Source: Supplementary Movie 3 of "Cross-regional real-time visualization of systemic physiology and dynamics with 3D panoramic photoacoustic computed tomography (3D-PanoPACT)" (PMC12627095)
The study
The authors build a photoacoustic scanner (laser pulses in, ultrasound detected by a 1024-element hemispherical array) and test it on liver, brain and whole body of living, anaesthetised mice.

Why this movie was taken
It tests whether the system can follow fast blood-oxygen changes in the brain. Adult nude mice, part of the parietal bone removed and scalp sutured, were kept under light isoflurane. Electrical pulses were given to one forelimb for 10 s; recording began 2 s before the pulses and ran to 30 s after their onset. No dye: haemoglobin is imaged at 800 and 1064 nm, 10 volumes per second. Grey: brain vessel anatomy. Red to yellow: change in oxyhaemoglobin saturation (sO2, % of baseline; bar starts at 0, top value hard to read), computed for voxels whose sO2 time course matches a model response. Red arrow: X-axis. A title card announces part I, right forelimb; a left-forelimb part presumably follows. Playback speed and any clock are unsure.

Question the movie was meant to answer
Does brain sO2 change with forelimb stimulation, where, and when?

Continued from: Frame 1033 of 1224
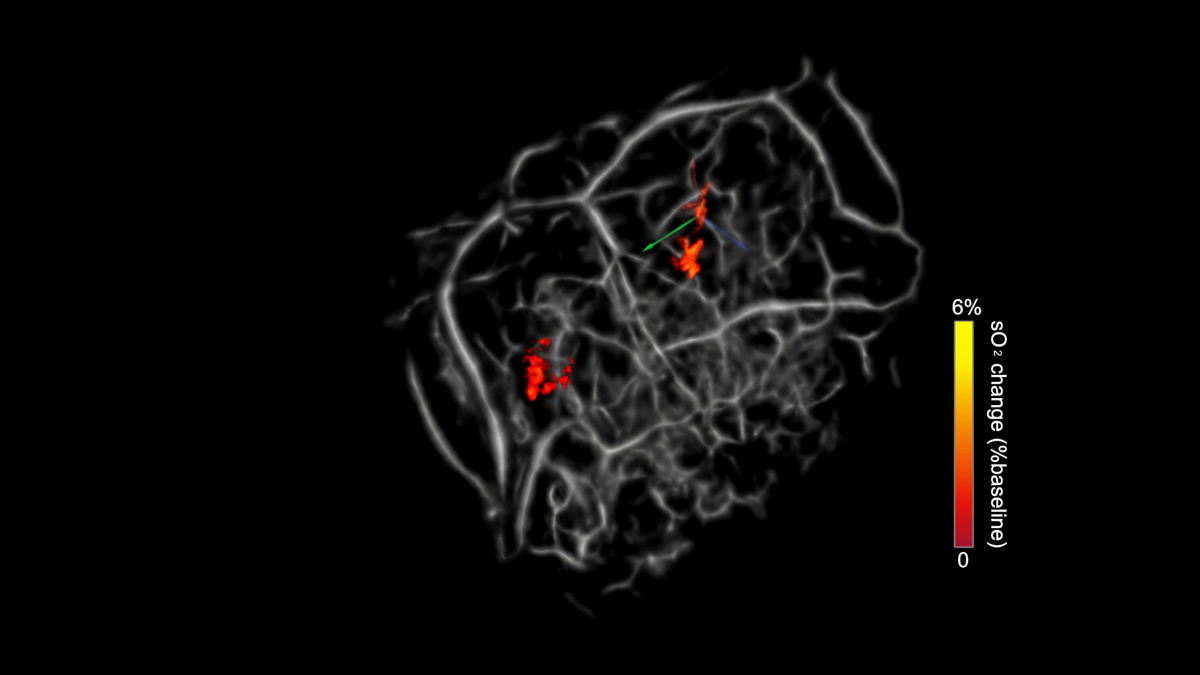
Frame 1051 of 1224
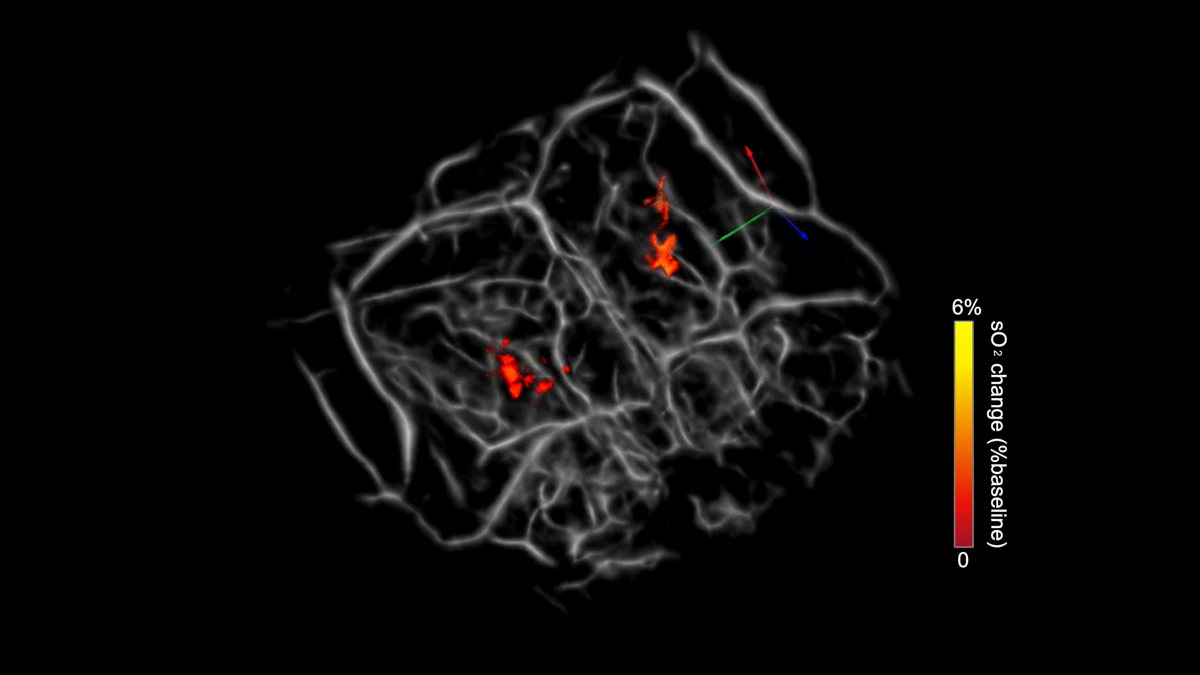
The cortex shows no new haemodynamic response: both sO2 gains keep about the same strength and extent as the brain turns, so this view adds anatomy rather than timing.

The turn does bear on how the two territories compare. Traced through the rotation so far, they lie at nearly the same depth below the top of the brain, while the midline sinus and its side branches, which lie higher, slide past them. This fits paired forelimb areas of somatosensory cortex, although it cannot identify a cortical layer. They are not exact mirror images: the left-forelimb territory lies further from the midline and slightly nearer the nose. Head tilt, vein layout or the voxels that happened to fit could explain the difference.

The left-forelimb gain now spreads as a main clump with small islands trailing toward the nose and the midline, none clearly tracing a vessel, as expected if separate venules and capillary beds respond or if selection drops the tissue between. In the other hemisphere, the clump and strand nearly touch again, so their separation in the last view was overstated; whether one vessel links them remains open.

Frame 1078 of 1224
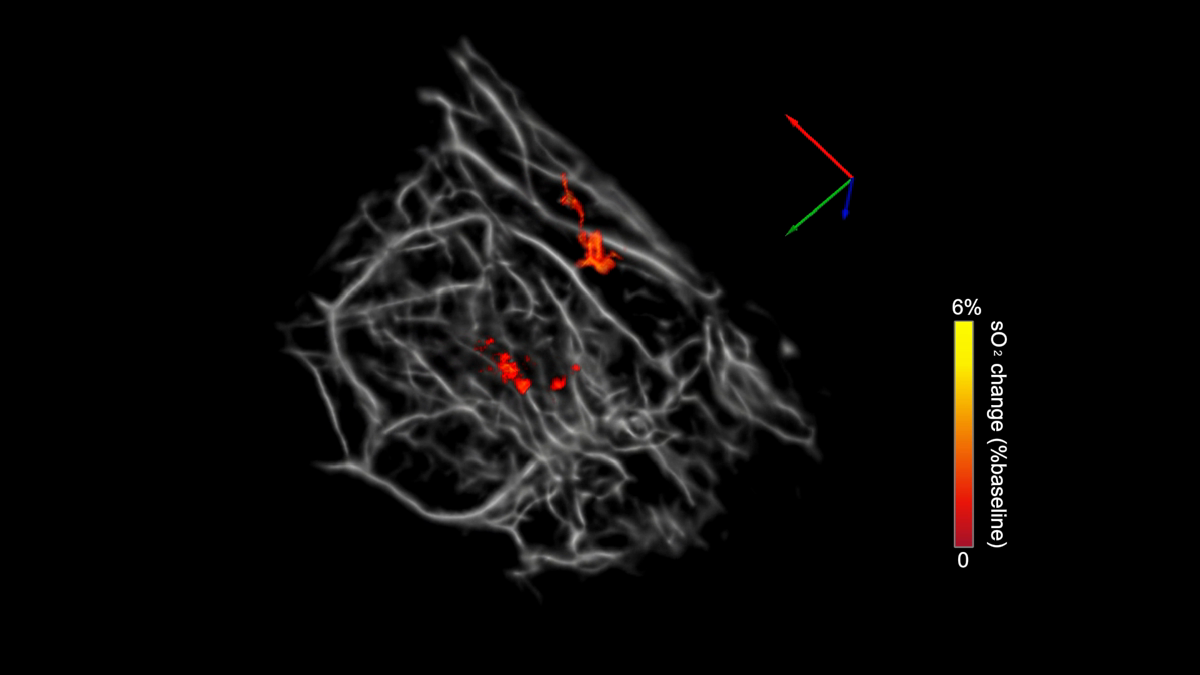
The cortex shows no new oxygenation response: both gains keep a similar strength as the brain turns.

The right-forelimb territory looks better connected than I had judged. A thin thread of sO2 gain joins the compact clump to the tailward strand and persists through a substantial turn, whereas a chance overlap should have opened up. One small vessel therefore probably links them, either a venule or vein carrying oxygen-rich blood or a dilating arteriole. This fixed map gives no flow direction to choose between these.

The left-forelimb gain does the opposite: its islands nearer the midline separate clearly from the main clump. They are probably distinct microvascular beds, although voxel selection could still hide a bridge.

The two territories now appear closer together only because the brain is seen more edge-on; each stays fixed among its own vessels.

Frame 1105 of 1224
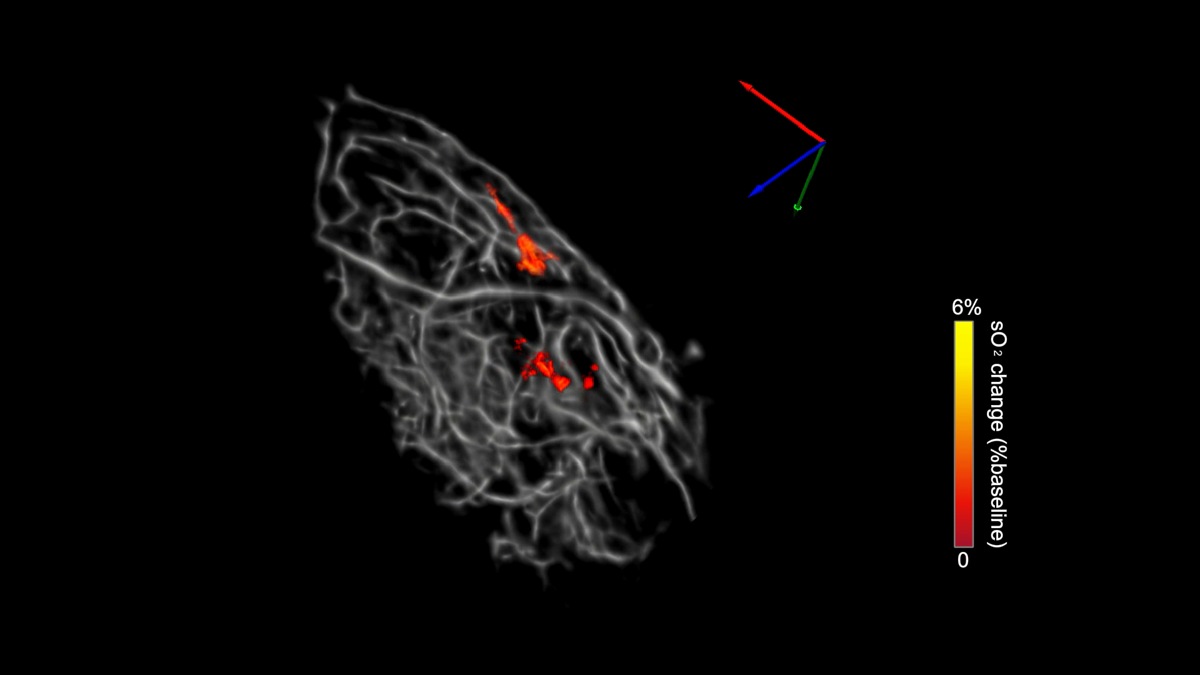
The cortex shows no new haemodynamic response: both sO2 gains hold similar strength as the brain turns.

The brain is now seen nearly side-on, from the hemisphere that holds the right-forelimb territory, and a large trunk crosses between the two gains. This trunk is probably that hemisphere's rostral rhinal vein, which in mice carries blood from the front of the sagittal sinus (PMC10944460), not the sagittal sinus itself. Its place between the gains is therefore an effect of the viewing angle and does not mark the midline, although neither gain overlaps it.

The right-forelimb strand, bent before, now looks straight and tapers to a very thin junction with the clump. A small vessel curving in depth would look like this, so one linking vessel remains likely, still without a direction of flow.

In the other hemisphere, the separate islands now lie mostly noseward of the main clump, so calling them nearer the midline told only part of their position. They are probably separate microvascular beds along the same cortical area, though voxel selection could still hide tissue joining them.

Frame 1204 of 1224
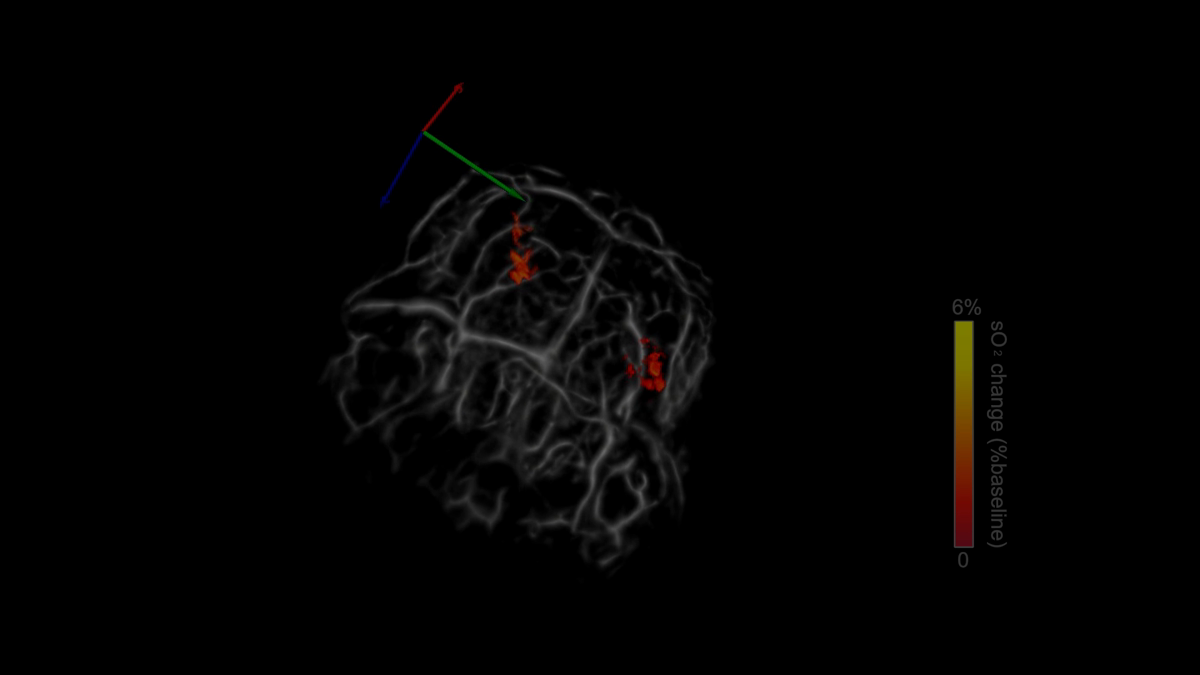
The cortex shows no new change in oxygenation: both sO2 gains turn with the vessels, then hold still, and the final dimming affects vessels and scale alike, so it is an editing fade rather than recovery.

The closing view, from above and in front, settles the anatomy better. The superior sagittal sinus runs back from the rostral confluence to the caudal one, where two transverse sinuses diverge, and it separates the two gains. The thick trunk that lay between them in the last view leaves the rostral confluence sideways, as a rostral rhinal vein should. Both gains lie behind these rostral veins and in front of the transverse sinuses, so in cerebrum rather than cerebellum, as forelimb somatosensory cortex should.

The right-forelimb clump and strand still meet only at a narrow neck, whereas most left-forelimb islands now overlap. One territory per limb, in separate hemispheres, supports local neurovascular coupling with crossed input. It does not name the sides: unmirrored, this view would put each territory on the same side as its stimulated limb, against other mouse work in which the response to paw stimulation is strongest contralaterally (PMC7283916), so a mirrored display is likelier than uncrossed pathways. Whether either gain is arterial or venous remains unresolved.

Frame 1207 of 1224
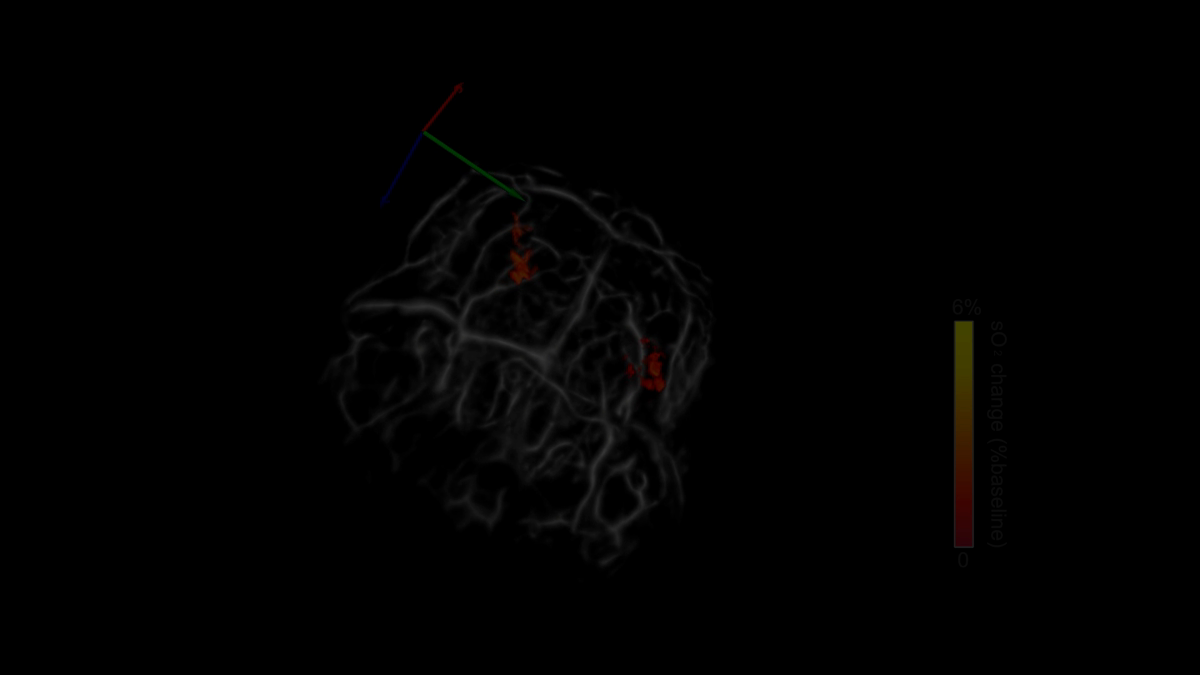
The cortex shows no new change in oxygenation: both sO2 gains keep their outlines and places among the vessels while everything dims together, as in an editing fade. Haemoglobin returning to baseline would dim the gains alone and leave the vessels and scale bright.

The held view does offer a clue to venous outflow. A branch that joins the rostral rhinal vein runs back along the right-forelimb hemisphere and reaches the edge of the clump. It runs close to the clump's depth, so the contact is probably more than overlap in projection, and it may drain that cortex forward, toward the nose. It carries no mapped gain, which fits dilution by blood from unstimulated tissue, or a time course that the voxel selection rejected. The map gives no flow direction, so its role as a drain is a guess.

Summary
Forelimb pulses should excite sensory afferents whose pathway crosses in the brainstem to reach the opposite somatosensory cortex. In other rodent work, active neurons there, with astrocytes and endothelium, trigger arteriolar dilation; inflow outpaces oxygen use, so local haemoglobin becomes more oxygenated. This movie shows only that last step.

In the right-forelimb trial, a patch in one hemisphere stayed near baseline from 0.0 to 2.2 s, rose for good by about 4.1 s, held roughly 2–3% from 4.8 to 6.0 s, and fell below half soon after 7 s. In the left-forelimb trial (frames 520–805), a cluster in the other hemisphere rose from about 3.3 s, reached a similar level at about 5 s, and fell below half by about 7 s. In each trial the other hemisphere showed no mapped gain. A closing view, titled as the responsive regions, shows both territories together as a fixed summary. They lie at nearly the same depth on either side of the sagittal sinus, between the rostral rhinal veins and the transverse sinuses, so in cerebrum.

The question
Largely yes. Brain sO2 rises locally with forelimb stimulation (frames 103–397 and 520–805), and the responding hemisphere switches with the limb, as crossed pathways predict. The anatomical side is not proven: the sides are unlabelled, and unmirrored, the geometry would put each territory on the stimulated side. Because other mouse work finds the strongest response contralaterally (PMC7283916), the display is probably mirrored.

When is less certain. If pulses began at 2 s, the sustained rise took about 1–2 s, but the clock's zero is unconfirmed. No unstimulated control appears, and voxel selection could hide bilateral or atypical responses.

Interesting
First, both gains faded by about 7–8 s, when pulses should still have been running if they began at 2 s. Adaptation, inhibition, arteriolar reconstriction or a clock offset could explain this, and choosing voxels by a model response partly forces the two trials to agree. I am fairly sure of the fall, unsure of the cause. Recording spikes and flow together, with marked pulse times and varied train lengths, would test it.

Second, the territories are not mirror images: the left-forelimb one is weaker in the summary map, further from the midline, slightly nearer the nose and broken into islands. Head tilt, vein layout or anaesthetic depth may explain this. The asymmetry is clear, its cause is not; repeated trials and more mice would help.

Third, the right-forelimb gain is a clump joined by a narrow neck to a tailward strand, and a branch of the rostral rhinal vein reaches the clump's edge. One small vessel may link clump and strand, but their joining flickers from volume to volume, so no spread is shown. Flow-direction imaging would test which vessels feed and drain this cortex.

